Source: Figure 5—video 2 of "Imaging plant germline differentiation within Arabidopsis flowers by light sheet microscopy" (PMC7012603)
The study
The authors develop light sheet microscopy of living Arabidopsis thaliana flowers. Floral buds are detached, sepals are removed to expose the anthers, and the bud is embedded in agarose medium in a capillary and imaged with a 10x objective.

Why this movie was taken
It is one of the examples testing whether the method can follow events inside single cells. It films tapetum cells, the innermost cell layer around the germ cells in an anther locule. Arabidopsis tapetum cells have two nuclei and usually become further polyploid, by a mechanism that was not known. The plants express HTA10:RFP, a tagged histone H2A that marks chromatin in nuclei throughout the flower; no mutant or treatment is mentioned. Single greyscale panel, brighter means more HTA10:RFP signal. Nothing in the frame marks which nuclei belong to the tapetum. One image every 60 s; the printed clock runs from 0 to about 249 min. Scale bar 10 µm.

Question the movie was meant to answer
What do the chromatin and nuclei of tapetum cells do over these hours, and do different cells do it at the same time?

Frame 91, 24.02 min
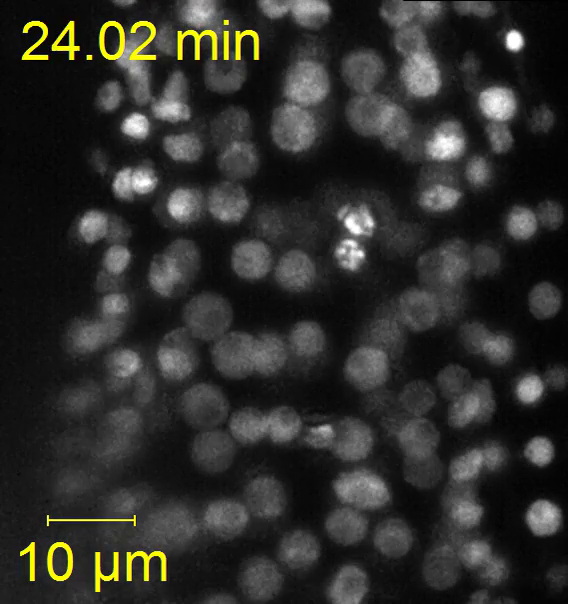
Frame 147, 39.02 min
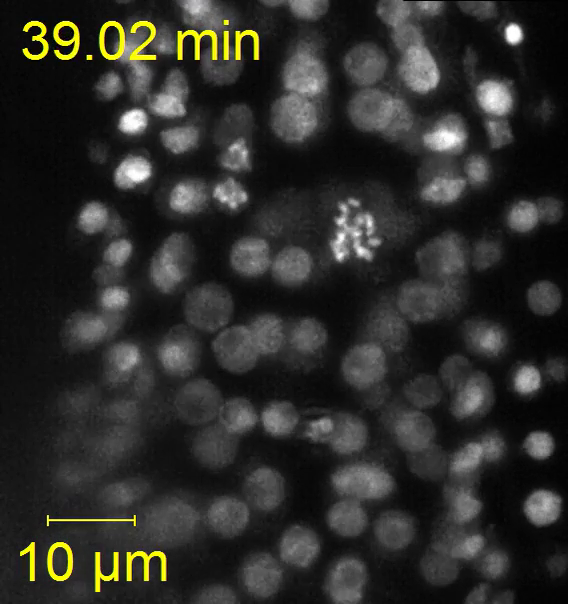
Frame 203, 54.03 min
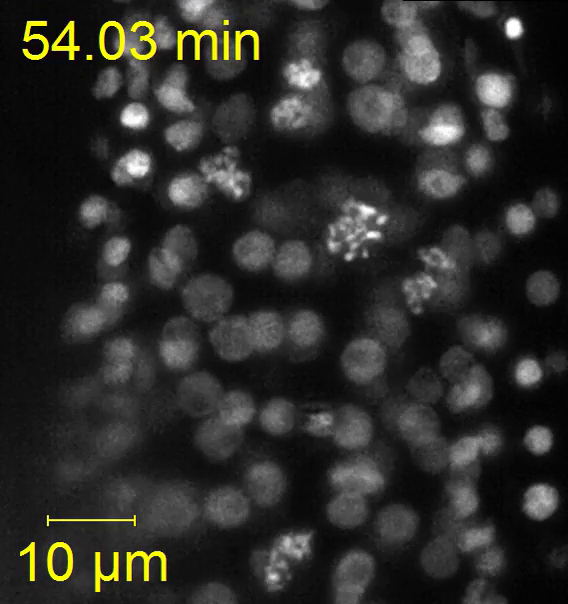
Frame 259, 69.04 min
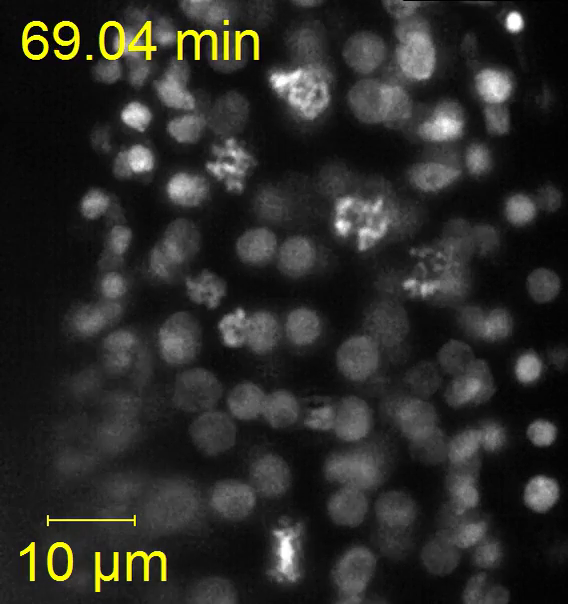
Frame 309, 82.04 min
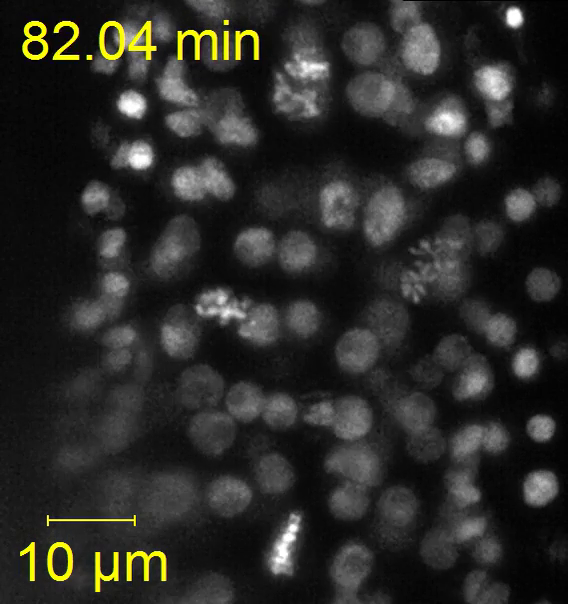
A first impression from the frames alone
Two partner nuclei pool their chromosomes into one mitotic figure and leave as two nuclei again. Seen: paired nuclei condense together (21-24 min), the clusters become one chromosome field (28-64 min), and two groups separate (71 min). The lower cell goes from two clusters (49 min) to one bar-shaped plate (69-85 min) and two groups (92 min). Inference: a common bipolar spindle would raise the ploidy of each nucleus while keeping the cell binucleate, a mechanism the background says was unknown. Nuclear envelopes, spindle and DNA content are unlabelled.

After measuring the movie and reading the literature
Two nuclei pool chromosomes, then split into two
In one filmed Arabidopsis anther, the two nuclei of a cell, which the authors identify as a tapetum cell, condensed together and pooled their chromosomes into one mass, and in 7 of 8 such cells two groups came out; the source paper already reports this as restitution mitosis.

What cannot be tested comes first: nothing labels spindles, membranes or centromeres, the movie is a partial projection, and it shows one anther. A shared spindle, mixing of the two sets and doubling of ploidy therefore remain inferences.

What is seen is solid. In 8 of 8 pairs of nuclei, both partners condense together and their chromosomes become one mass; in 7 of 8, two groups come out. Two of the seven are only partly followed. Partners are synchronous, while different cells start anywhere from about 20 to 205 min. Images were drift-corrected and repeats removed.

The lower cell is the clearest. Two clusters 5 um apart at 49-51 min join at 53 min, form a bar about 7 um long by 70 min, and the bar splits at 86-90 min into two parallel bars. The daughters separate at about 87 degrees to the plate. The top cell also splits at about 75-80 degrees to its plate, although its final axis equals its original one, so simple touching and parting is unlikely there too.

Several measurements are less favourable. The bottom cell splits at only about 50 degrees to its plate and the left-of-centre cell at 20-30 degrees, with one daughter obscured. The centre cell shows no edge-on plate, and the right cell no split at all, perhaps because it divides along the line of sight. Summed histone signal after division is 4-9% higher in two cells and 14-18% lower in two others, and it is higher again at the plate stage, so it says little about DNA. The first reader's ploidy inference is thus reasonable but untested here; chromosome number per nucleus, not necessarily DNA amount, is what should double at this division.

Two side-by-side spindles whose daughters fuse at each pole would look the same and are not excluded.

The finding is not new. The paper's abstract names restitution mitosis, its Results say that chromosomes from two nuclei form a single metaphase plate and yield two nuclei with a duplicated set, and Figure 5B displays what appears to be this same lower cell. The supplements add processing details only, in the parts read. The nearest other paper opened, PMC6559805, describes tapetum cells becoming multinucleate in the same period, a different step.

Four other movies do not repeat it: two show later stages with no obvious pooled figure in 32 sampled frames each, and two are unsuitable. It is a true observation that the authors already published.

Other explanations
1. Two parallel or merged spindles overlapping in projection. Separate spindles should give four groups. Extra objects did appear in the segmentation of the left-of-centre and low-left cells (3 at some time points); by eye these are neighbouring nuclei. Two spindles lying side by side whose daughters fuse at each pole would look the same as one and are not excluded. About 7%.

2. The two sets meet and part without sister separation or mixing. The lower cell (plate split across its length, axis turned 60 deg) and the top cell (same pair axis but plate about 75-80 deg to it) argue against it. In the bottom, left-of-centre and low-left cells it is not excluded by geometry. About 2%.

3. Pooling without anaphase, giving one nucleus (mitotic slippage or fusion). Contradicted in 7 of 8; open for the right-hand cell, where anaphase along the viewing axis is equally or more plausible.

4. Drift, repeated frames or chance overlap. Distinct, drift-corrected frames and unmoving neighbours exclude it. Below 1%.

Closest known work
Nearest: PMC7012603 (opened; source): same movie, same process, same conclusion. Nothing is left as new except per-cell timings and the record of cells that do not give a clean plate or visible anaphase.

PMC6559805 (passages opened): live Arabidopsis anthers; tapetum cells become poly-nucleate by endomitosis, from zygotene to diplotene. Same tissue and period; the passages do not describe two nuclei pooling into one plate.

PMC10952600 (passages opened): barley tapetum endomitosis in sections; no pooled plate in the passages.

PMC9857336 (passages opened): review, names tapetal binucleation only.

PMC7902515: opened for search terms, no match.

Oksala and Therman 1977 and Weiss 2001 are cited by the source; not read.

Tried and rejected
Frame repeats and drift as the cause: rejected. Rotation of the pair axis as a general sign of a shared spindle: rejected, large in 2 cells only. Conserved summed signal as evidence on DNA content: withdrawn as support, since it varies by about 20% in both directions and rises at the plate stage. Perpendicular split as a universal result: not met, clean in 2 cells, likely in 1, unmet or unmeasurable in 5. The texture detector also responded to drifting bright nuclei and clock text, so events were accepted only by viewing. The nine literature searches returned no other live record of pooled tapetum mitosis, but cover titles and abstracts only.

